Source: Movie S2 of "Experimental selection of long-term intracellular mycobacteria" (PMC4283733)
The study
The authors keep a culture of RAW 264.7 mouse macrophages infected with the vaccine strain Mycobacterium bovis BCG for at least 2 years, splitting and re-plating the cells, to study bacteria living inside host cells for a long time.

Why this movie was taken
It follows one group of infected cells in the long-term culture. The bacteria express GFP (green). Uninfected RAW 264.7 macrophages stably expressing an endoplasmic reticulum marker, ER-mCherry (red), were added to the dish about 4 h before imaging; the long-term culture cells do not carry this red marker. The grey image shows the cell outlines. Live confocal imaging, one focal plane, 63× objective. The caption gives one image every 5 min for 62 h; the printed clock (h:min:s) runs from 0 to 60 h in this file. About half of the file's frames appear to be repeats. Single panel. Scale bar 10 µm.

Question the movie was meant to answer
What happens over time to the infected macrophages, their bacteria and the neighbouring cells, and does the number of infected cells change, and if so, how?

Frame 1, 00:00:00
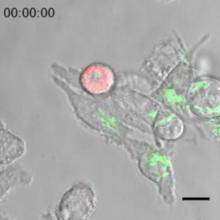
This is a long-standing truce between a dividing host and a slow-growing parasite. RAW 264.7 macrophages engulf BCG into phagosomes, and mycobacteria are known from other work to hinder phagosome maturation and so survive there. BCG typically doubles in about a day, while RAW cells often divide faster, so an infected population lasts only if bacteria grow, are shared out at host division, or pass to new cells after release or host death. Killing of bacteria, or loss of infected hosts, would push the other way. The ER-mCherry macrophages test for transfer: GFP bacteria inside one would mean it had acquired them since being added.

At the start, roughly half a dozen cells in the cluster carry GFP-BCG, packed in dense cytoplasmic clumps rather than spread as single rods. Their hosts look intact: several are spread, with long processes, while others are rounded, which could mean approaching mitosis, weak adhesion or stress. The one ER-mCherry cell is round and smooth against the elongated infected cell, probably still settling after plating, and contains no clear bacterial signal. Several unmarked neighbours also show no GFP, so they are probably uninfected culture cells, although one focal plane could miss bacteria.

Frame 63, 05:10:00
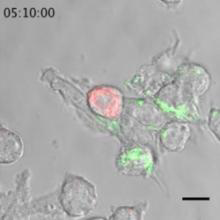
The infected macrophages stay active and keep their bacteria while the cluster rearranges; no division or lysis is visible. The lowest infected cell pulls in its long tail over the last two hours and rounds up over a dense GFP-BCG mass, leaving thin, probably retraction, fibres. This could precede mitosis or be ordinary detachment, and its shape alone cannot say which. Its bacteria remain bright, so there is no sign of wholesale killing or release.

The ER-mCherry cell loses its smooth round form, extends ruffles by 50 min and then flattens against its infected neighbour, as expected of a settling, motile macrophage. Its ER surrounds a clear nucleus, and GFP lies beside or beneath it rather than convincingly inside, so contact has not yet produced visible transfer.

The ragged upper cell, which I took as probably uninfected, shows GFP from about 2 h 40 min. Bacteria may have entered the focal plane, or been taken up from neighbours; uptake itself is not seen.

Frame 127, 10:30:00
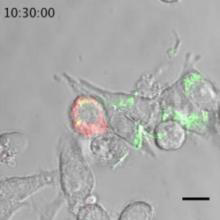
The ER-mCherry macrophage probably acquires BCG as the infected neighbour touching it comes apart. No lasting GFP overlaps its ER until 05:40; at 05:50 a bar of GFP crosses it, and patches recur to 10:30, with gaps around 07:00 and 08:10. Between 05:40 and 06:10 that neighbour withdraws its long tail and rounds up, leaving rods strung between itself, the ER-marked cell and the lowest infected macrophage. The bar may come from these bacteria, although one plane cannot exclude overlying rods.

Two infected hosts are probably lost. The lowest one never divides: it turns granular, its GFP-BCG mass breaks up, and from 08:10 the mass is gone from view, leaving a bright remnant that drifts out of focus. The rounded neighbour shows a brief cleft at 08:50 but yields no daughters, and from 09:30 it is a granular body with a stiff bundle of rods at its edge, as expected of mycobacteria clumped by their waxy walls.

An elongated neighbour carries a bright clump from 08:40, perhaps scavenged. The ragged upper cell shrinks to a granular body. A cell at the far edge without visible GFP blebs into a grape-like cluster by 07:50 and inflates a clear balloon by 10:10, as in apoptosis followed by membrane failure, so bacterial load need not explain every death.

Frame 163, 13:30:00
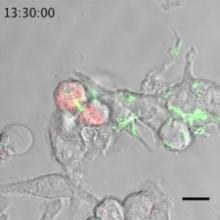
The ER-mCherry macrophage divides, carrying its newly acquired BCG through mitosis. Until 12:30 its ER encircles a clear nucleus, with GFP overlapping it in shifting patches. By 12:40 the cell is spherical, its large nuclear clearing is gone and ER signal fills much of the interior, as expected once the nuclear envelope breaks down; the bacteria form one compact bar to one side. A furrow cuts in by 13:10, and by 13:30 two ER-marked daughters lie side by side. Bacteria that stay with the cell through rounding and cleavage strengthen the case for true internalisation.

The GFP clump now spans the cleft between daughters, so who inherits it is undecided. Bacteria probably have no dedicated segregation machinery here, so a single clump could go to one daughter, leaving the other nearly clean, or be split.

Elsewhere the infected hosts persist, shifting their bacterial clumps without clear loss. From 12:40 a spiky BCG clump lies beside the rounded host with no cell outline around it, so some bacteria are probably free and within reach of other macrophages.

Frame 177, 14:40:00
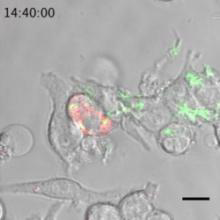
The ER-mCherry macrophage may be failing to complete cytokinesis, with BCG lodged in its cleavage furrow. From 13:30 to 14:00 the GFP clump stretches into a narrow bar bridging the two daughters; by 14:20 their ER opens around nuclear clearings, consistent with nuclei re-forming after mitosis. Instead of separating, the daughters then draw together, and by 14:40 they share one oval outline with no clear boundary. In other cells, bulky material in the furrow can block abscission and leave a binucleate cell. However, only one nuclear clearing is distinct at 14:40, so the daughters may simply overlap or press together; my earlier reading of a completed division is therefore provisional.

The bacteria are no longer one bar: GFP lies around the lower nucleus from 14:20 and near both ends of the joint body by 14:40. If the daughters are separate, both may have inherited BCG. The unmarked neighbour extends into the vacated space, while the rounded infected cell becomes vacuolated but keeps its bacteria, probably under stress.

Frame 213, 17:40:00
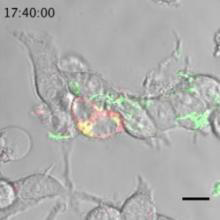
The ER-mCherry macrophage now looks like one binucleate, infected cell, so cytokinesis has probably failed. From 15:00 its ER surrounds two nuclear clearings and runs between them without a visible boundary; the cell keeps this form to 17:40, which weakens the idea of two overlapping daughters. GFP-BCG persists within the ER territory, mainly beside the lower nucleus, densest between the two nuclei from 16:10. The bacteria in the furrow may have blocked abscission: in epithelial cells, a Salmonella microcolony caught there makes the furrow form and then collapse, leaving two nuclei (PMC4936369). That is not proven here. The outcome would be one larger infected host instead of two.

The unmarked neighbour elongates away while its base covers the dead neighbour's remains; a bundle of rods, probably the one already lying against them, is bright again there from 16:50. The cell is probably scavenging released BCG, but the rods could still lie outside its membrane. The free spiky clump, or one like it, rests on bare substrate at the field's edge from 14:50.

In the touching infected cells, a compact BCG rosette (16:10 to 17:10) loosens into scattered rods by 17:40. The rounded, vacuolated host is no longer recognisable by then; retraction-like fibres where it sat suggest re-spreading rather than lysis, so it may have recovered.

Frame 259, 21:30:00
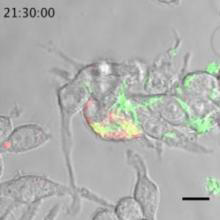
The binucleate ER-mCherry macrophage survives with its BCG and may be taking on more. Its ER outlines two separate nuclei until 20:50, about seven hours after the attempted division, which strengthens the case for failed cytokinesis. A GFP patch stays beside the lower nucleus throughout, so the bacteria are neither cleared nor expelled. At 19:00 and 19:40, ER signal overlaps the neighbour's bacterial clump at their contact. By 21:30, GFP flanks and crosses the lower nuclear area, beside a splayed bundle in that neighbour. This could be further transfer from a living host, but growth, regrouping or an overlying cell could look the same; rapid growth alone is unlikely for so slow a bacterium.

The unmarked neighbour repolarises, withdrawing its outer extension and spreading a thin lamella over the cluster. The BCG at its base frays and is gone from there by 20:20, either engulfed and moved or out of focus, so scavenging remains unproven.

The other infected hosts keep their clumps, with no visible lysis or division.

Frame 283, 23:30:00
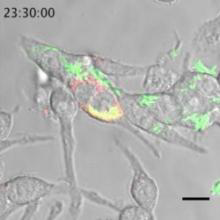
The ER-mCherry macrophage holds its own pool of BCG, distinct from its infected neighbour's. From 21:30 to 21:50 the two masses almost merge at the contact. From 22:10 the neighbour's GFP bundle slides along the ER-marked cell's upper border and away from the cluster, while the ER-associated bacteria stay behind and gather into one crescent against the lower nucleus. That separation makes overlying rods an unlikely explanation for this pool. The crescent is larger than the earlier patch, which fits further uptake, but regrouping into the focal plane could contribute. Two nuclei remain clear in one body, so the binucleate host still tolerates its load.

An infected cell pushes a pointed process outward from 22:10, with GFP inside it from 22:30, so a bacteria-laden host can still polarise and carry BCG with it. As it emerges, the unmarked stalked neighbour resolves as a separate, rounded cell without visible GFP; the lamella I assigned to that neighbour was probably at least partly this infected cell's.

The other infected hosts keep their clumps, without visible lysis or division.

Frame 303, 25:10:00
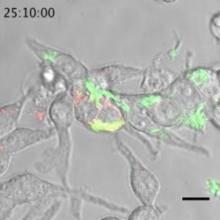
The binucleate ER-mCherry macrophage keeps its acquired BCG and may be taking in a second mass, while the number of infected hosts visibly stays the same. The crescent remains pressed against the lower nucleus throughout, with no sign of clearance. On the opposite side, the GFP clump at the contact with the infected neighbour sends a wedge between two ER patches, clearest from 24:40, and by 25:10 it points toward the gap between the nuclei. This could be uptake from the neighbour, or a bacteria-filled part of that neighbour indenting or overlying the ER-marked cell; one plane cannot decide.

The pointed infected cell keeps a smaller clump near its tip, with its nucleus between this and the contact mass. By 25:10 its body seems to end where that mass begins, so my assigning the mass to this neighbour is now less secure.

Unmarked macrophages without clear GFP advance toward the old cell remains, potential new hosts, but none visibly acquires bacteria. No infected cell visibly divides or lyses.

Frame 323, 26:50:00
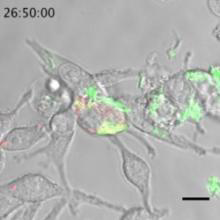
An infected macrophage beside the ER-mCherry cell probably dies abruptly, the first likely loss of an infected host since the two early ones. Its body is still smooth at 26:30. By 26:40 it has turned coarse and granular, with its GFP-BCG scattered, and by 26:50 it is a compact granular body with bacteria along one side. So fast a collapse suggests membrane failure, though violent blebbing could look similar. The bacteria stay bright, so they seem to outlast their host and could infect its neighbours. A GFP rod also appears outside the cluster, but a thin bar was already there, so its release now is unproven.

The binucleate ER-mCherry macrophage keeps its crescent of BCG. The GFP wedge shrinks back from between its nuclei by 26:40, so full engulfment there is not supported. However, GFP overlaps its outer ER patch at 25:40 and again at 26:40 to 26:50, possibly a small second uptake or overlying rods.

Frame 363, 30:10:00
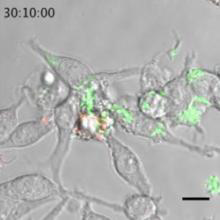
The binucleate ER-mCherry macrophage dies, so its tolerance of acquired BCG ends about 16 hours after the failed division. It is still smooth at 29:00, although its crescent of bacteria has begun to splay. By 29:40 its edge is beaded with blebs and its ER is breaking into patches, and by 30:10 it has shrunk to a dense, granular body. Blebbing followed by shrinkage resembles apoptosis, perhaps driven by bacterial load, failed cytokinesis or both; a late loss of membrane integrity cannot be judged here.

Its crescent breaks into GFP patches among the ER fragments, still bright, so these bacteria probably outlast their second host. The two contact masses stay bright outside the main ER remains, which favours their belonging largely to neighbours, though the upper one now lies among debris.

The host that collapsed earlier stays a compact, GFP-containing body, supporting death. With two likely losses, infected hosts have decreased locally. An unmarked macrophage reaches the fresh corpse, but no uptake is visible yet.

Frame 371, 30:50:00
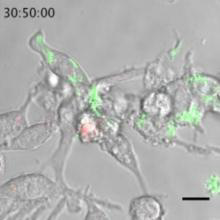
The dead ER-mCherry macrophage is breaking up, and its neighbours are probably starting to scavenge it. By 30:20 the corpse has two lobes. One becomes a compact body retaining ER marker, while the other, carrying most of the visible GFP-BCG, loses almost all ER signal and much of its GFP by 30:50. The unmarked macrophage below presses its front against this second lobe and fills with bright granules or vacuoles by 30:50, as expected of engulfment, though no BCG is clearly inside it yet. Some bacteria could simply have left the focal plane.

The pointed infected cell broadens its tip, and by 30:50 GFP extends from its base to that tip. As the contact mass loses its branch toward this cell, the cell may have drawn in those bacteria; a faint ER-mCherry speck inside hints at swallowed debris.

The infected neighbour on the other side pulls away from the corpse with a beaded edge, perhaps stressed, but keeps two BCG clumps. The earlier collapsed host becomes bilobed and loses visible GFP, so survival of its bacteria is now less certain.

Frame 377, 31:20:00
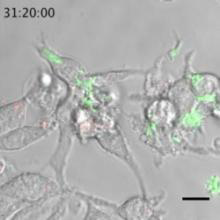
The dead ER-mCherry macrophage is losing what is left of its contents. Its compact lobe fades sharply in ER signal by 31:00 and stays pale, which suggests leakage through failed membranes, though a shift in focus could contribute. The other lobe no longer shows clear GFP-BCG, so where those bacteria went is unknown. The unmarked macrophage still touches this debris, but its bright granules are gone by 31:00 and it shows no GFP, which weakens my reading of engulfment.

The pointed infected cell withdraws its broad tip, leaving fine, probably retraction, fibres, and gathers its outer BCG into one patch. By 31:20 the bacteria at its base run into the contact mass, consistent with uptake or simply with overlap.

The beaded infected neighbour keeps retreating and fraying, and one of its two GFP clumps dwindles, so it may be the next host to fail. The collapsed host beside it looks rounder again, with GFP specks at their border, possibly the neighbour's own bacteria. No infected cell divides.

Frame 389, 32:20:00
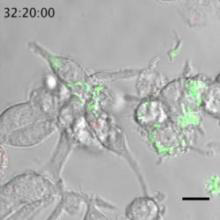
The unmarked macrophage below the corpse now probably is scavenging. From 31:50 its front climbs through the debris, and by 32:20 its outline encloses granular material with an ER-mCherry speck, as expected if it is engulfing its neighbour's remains; this revives the reading I had weakened. The dead cell's compact lobe keeps its ER signal until 32:00, then loses it. The contact mass of BCG separates from the bacteria at the pointed cell's base and becomes a column at the scavenger's leading end. Infection by efferocytosis (uptake of dead cells) is therefore possible, but the rods could still be outside it.

The beaded infected neighbour does not fail: it contracts, and its BCG gathers by 32:00 into a bright crescent around a clear area, probably its nucleus. The earlier dwindling was thus more likely regrouping or focus than bacterial loss. GFP also reappears within the collapsed host's outline, so its bacteria may have survived. No infected cell visibly divides or newly dies.

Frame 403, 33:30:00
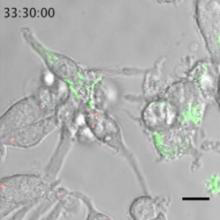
A roaming macrophage has probably picked up free BCG, a route by which bacteria could gain a new host without a parent cell dividing. At 32:20 and 32:30 its thin, ruffled front nears the GFP rods lying outside the cluster; by 32:40 the rods are gone from there, and by 33:20 GFP lies within this cell's outline. Engulfment itself is not seen, and the cell may already have carried bacteria.

Meanwhile an infected host probably dies. The bacterial clump at the far upper end of the cluster proves to belong to a separate cell, which rounds up with a beaded, blebbing edge by 32:40. Its GFP then fades to patches beside a bright body, through release, damage or focus. Gain and loss may thus offset each other.

The beaded neighbour's BCG almost encircles its nucleus by 32:40, then reopens into a crescent, supporting regrouping. The scavenger keeps ER-mCherry specks among vacuoles, but the BCG column remains at its tip and meets the pointed cell's base, so its infection is still unproven.

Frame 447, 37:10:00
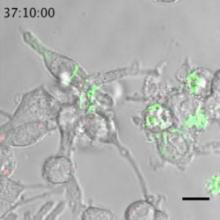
A macrophage without visible GFP divides below the cluster, so uninfected cells renew the pool of potential hosts. It rounds up from 33:40, cleaves at 34:20 and lies as two separate round daughters by 34:30, neither with visible GFP.

The BCG meanwhile outlast the trouble in their hosts. At the far upper end of the cluster, a compact bright clump reappears from 33:40 and stays to 37:10, so the fading I took as possible release or damage was probably focus. The body holding it seems to inflate a clear balloon by 34:20, which supports that host's death. The collapsed host's GFP also returns, from almost none at 34:20 to much of its outline by 36:20; so fast a rise cannot be growth of so slow a bacterium, and focus or rearrangement fits better. The beaded neighbour's crescent moves round its nucleus (34:00 to 34:40) and disperses into faint, scattered rods.

The pointed infected cell probably draws in bacteria: a bar at its base swings up into its body between 35:20 and 37:10. The scavenger's ER-mCherry specks fade by 37:10, consistent with digestion of debris, yet the BCG column persists at its tip, so its infection stays unproven.

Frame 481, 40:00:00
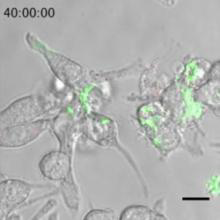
The scavenging macrophage has probably become infected, through uptake of its dead neighbour's remains or of the adjoining BCG. A compact GFP patch appears within its upper outline at 37:20 and stays there to 40:00, separate from the column at its tip and beside bright vacuoles. That persistence makes internalisation much more likely, though engulfment itself is not seen and overlying rods remain possible. Faint ER-mCherry nearby fits mixed cargo of debris and bacteria. The cell keeps its long process, so it tolerates this load so far.

The pointed infected cell does not keep the bar I thought it was drawing in: by 38:40 those bacteria run back into the contact mass, leaving little GFP in its body except near the tip. A GFP bar already lying by the stalked neighbour's top gathers into a patch by 38:40, possibly a further transfer.

Across the gap, loose rods outside the beaded neighbour vanish by 40:00 as GFP concentrates along its border, through uptake, regrouping or focus. No infected cell visibly dies or divides, so transfer may be adding a host.

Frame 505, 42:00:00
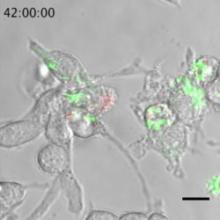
The scavenging macrophage keeps its BCG, which strengthens the case that it is a new infected host. From 40:20 its GFP patch lengthens into a bar with ER-mCherry specks beside it, as expected of bacteria swallowed with the dead cell's debris, and the patch stays put as the cell shortens and rounds by 42:00. Its long process remains, but bright vacuoles swell below, perhaps from digestion or stress.

A ruffled edge with strong mCherry-channel signal forms beside the contact mass by 40:50 and persists. No such signal was there at 40:00, and it lies apart from where the corpse sank below the scavenger. It could be ER-mCherry debris taken up by a neighbour or fluorescence arising in dying material, so it does not show where the old corpse went. The GFP by the stalked neighbour merges with the contact mass by 41:00 and is not retained, so transfer there is unsupported.

The pointed infected cell carries BCG from its tip back toward its body. Across the gap, the lower cell spreads knobbly, bleb-like processes while its GFP scatters and dims, leaving bacteria concentrated in the adjoining dead round body; stress, transfer or focus could explain this. No infected cell clearly lyses or divides.

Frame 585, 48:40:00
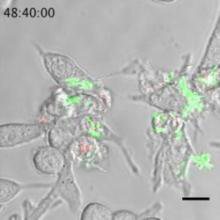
Infected macrophages appear to be gathering BCG from their surroundings, rather than dividing. Across the gap, the lower macrophage, which already carried bacteria, recovers GFP: a bar lies along its border with the dead, collapsed host by 43:00, and patches sit within its own outline from 43:20. By 47:40 the two have drawn apart and the patches go with the macrophage, which favours uptake from that corpse, though its own bacteria could have come back into focus. It then extends long processes, and a free, spiky clump of bacteria that stayed put until 47:40 is moved about 9 µm to lie against its edge by 48:40. The macrophage probably captured and pulled it, but rods still project outside, so it is not engulfed.

The scavenger's BCG patch enlarges from 44:20, probably through regrouping or more uptake. A granular body with mCherry-channel signal emerges beneath it by 48:20, perhaps old corpse material. However, the collapsed host, with no ER-marked origin, also gains this signal from about 42:50, so dead-cell autofluorescence is likely and the signal alone does not identify the corpse.

The pointed infected cell moves its bacteria from tip to base, where they now form a bar distinct from the contact mass, so it remains infected.

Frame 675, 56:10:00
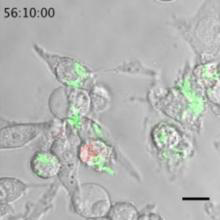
A previously clean macrophage probably becomes infected while a bacteria-laden body beside it breaks down. The smooth round cell below the scavenger has no GFP at 48:40; BCG gathers against its outer edge from 51:10 and enlarges by 53:40. GFP first lies within its rim at 55:30, and by 56:10 the outside clump is gone and GFP fills part of the now granular cell, which fits uptake, although engulfment itself is unseen and the granularity could mean stress.

The body holding the contact mass rounds up by 51:10, then swells clear balloons from 55:20, suggesting membrane failure. Its BCG shifts to its lower pole from 51:40 and ends against the cell beneath, a possible next host. A neighbour without visible GFP also balloons, so infection need not explain every death.

Across the gap, the captured clump overlaps the lower macrophage's edge at 49:10 to 49:30, but from 50:30 to 52:00 rods fan out beyond that cell's outline, so full uptake is not supported. The macrophage keeps faint GFP of its own and contracts beneath the dead, collapsed host by 55:40. The pointed host keeps its BCG. GFP and mCherry-channel signal recur in the body under the scavenger, probably dead material still harbouring bacteria.

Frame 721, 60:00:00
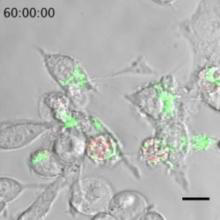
Infected macrophages are still dying while their BCG stays bright and within reach of new hosts. The ballooned body with the contact mass collapses into granules between 59:20 and 60:00, confirming its death; its bacteria lie against the rounded macrophage beneath, which shows no clear GFP inside.

Across the gap, the long-dead collapsed host is carried along as the lower macrophage contracts and re-spreads beside it: its compact outline deforms by 57:40 and turns coarse by 58:00, with stronger mCherry-channel signal. It has no known ER-marked source, so dead-cell autofluorescence is likely. A BCG clump comes into view beside this macrophage at 56:40, joined to the dead body by a strand of rods, and at 60:00 GFP lies both just inside and just outside the macrophage's edge. It may be the clump pulled in earlier, now held at the surface or partly engulfed.

The newly infected round cell looks smoother, and its GFP patch shifts round its rim while the cell stays intact, favouring internalisation and tolerance. The pointed and triangular hosts also persist. Over the movie, infection seems sustained mainly by death and re-uptake; no unmarked infected host visibly divided.

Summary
RAW macrophages and BCG form an unstable partnership: hosts live with bright bacterial clumps for many hours, some die, and their bacteria come within reach of other macrophages. At 00:00, about six cells carried GFP-BCG. Two touching hosts were probably lost between 08:10 and 10:30, shedding rods. As one of them pulled away from the ER-mCherry macrophage, GFP first crossed that cell's ER (05:50) and recurred thereafter. The ER-mCherry macrophage entered mitosis (12:40) and cleaved (13:10), but its daughters rejoined into one apparently binucleate infected cell by 15:00, which kept its bacteria until it blebbed and shrank (29:30 to 30:10). Other hosts probably died at 26:40 and 32:30. A scavenging macrophage entered the debris (32:20) and held a GFP patch from 37:20. Other likely gains were a roaming cell (33:20) and a smooth round cell (55:30 to 56:10). A free BCG clump was dragged about by a macrophage that was already infected. At 60:00, several living hosts still carried BCG beside dead, bacteria-laden bodies. Bacterial viability was not measured.

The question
Partly. Infected macrophages move, keep BCG for hours to days, and sometimes die; bright bacteria remain, and some neighbours probably acquire them. Host numbers fluctuate: about six losses (08:10; 09:30; 26:40; 29:30 to 30:10; 32:30; and a body that ballooned from 55:20 and collapsed by 60:00) are set against about four probable gains (from 05:50; 33:20; 37:20; 55:30 to 56:10). The final count of living hosts, roughly five, is close to the initial half-dozen, so I see turnover rather than clear net growth or clearance. Division did not visibly add infected hosts here: the one infected division ended as a single cell, whereas a macrophage without visible GFP divided normally (34:20 to 34:30), renewing potential hosts. In a companion movie of the same kind of culture, GFP-carrying macrophages do divide, with bacteria visible in only one daughter in two cases and in at least two when a very large host splits, so division can also spread or dilute infection. One focal plane, unseen engulfment and cells crossing the field's edge make exact counts uncertain.

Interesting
First, the ER-mCherry macrophage probably failed cytokinesis with BCG in its furrow (13:10 to 17:40). In Salmonella-infected epithelial cells, a microcolony in the furrow makes it collapse and leaves two nuclei (PMC4936369); BCG clumps might do the same. I am fairly confident of the failure, less so of its cause. Membrane and nuclear markers in 3D, comparing divisions with bacteria, inert beads or none, would test this.

Second, BCG first overlapped that macrophage's ER within minutes of its infected neighbour retracting and rounding (05:40 to 06:10), hours before that neighbour looked dead. Bacteria might be handed over as a failing host detaches, but overlying rods are possible; confidence is low. Differently labelled donor and recipient membranes, a death dye and 3D imaging would decide.

Third, the scavenger's GFP patch appeared near ER-mCherry specks (37:20 to 42:00), suggesting that clearing a corpse can infect the cleaner. In human macrophages, M. tuberculosis spreads and kills serially this way (PMC5319838). Confidence is moderate, because free rods were also adjacent and a corpse without known ER marker later gained mCherry-channel signal, so autofluorescence may mimic debris. Blocking efferocytosis (for example, masking phosphatidylserine), with pH and bacterial viability reporters, would test the route and the cargo's fate.

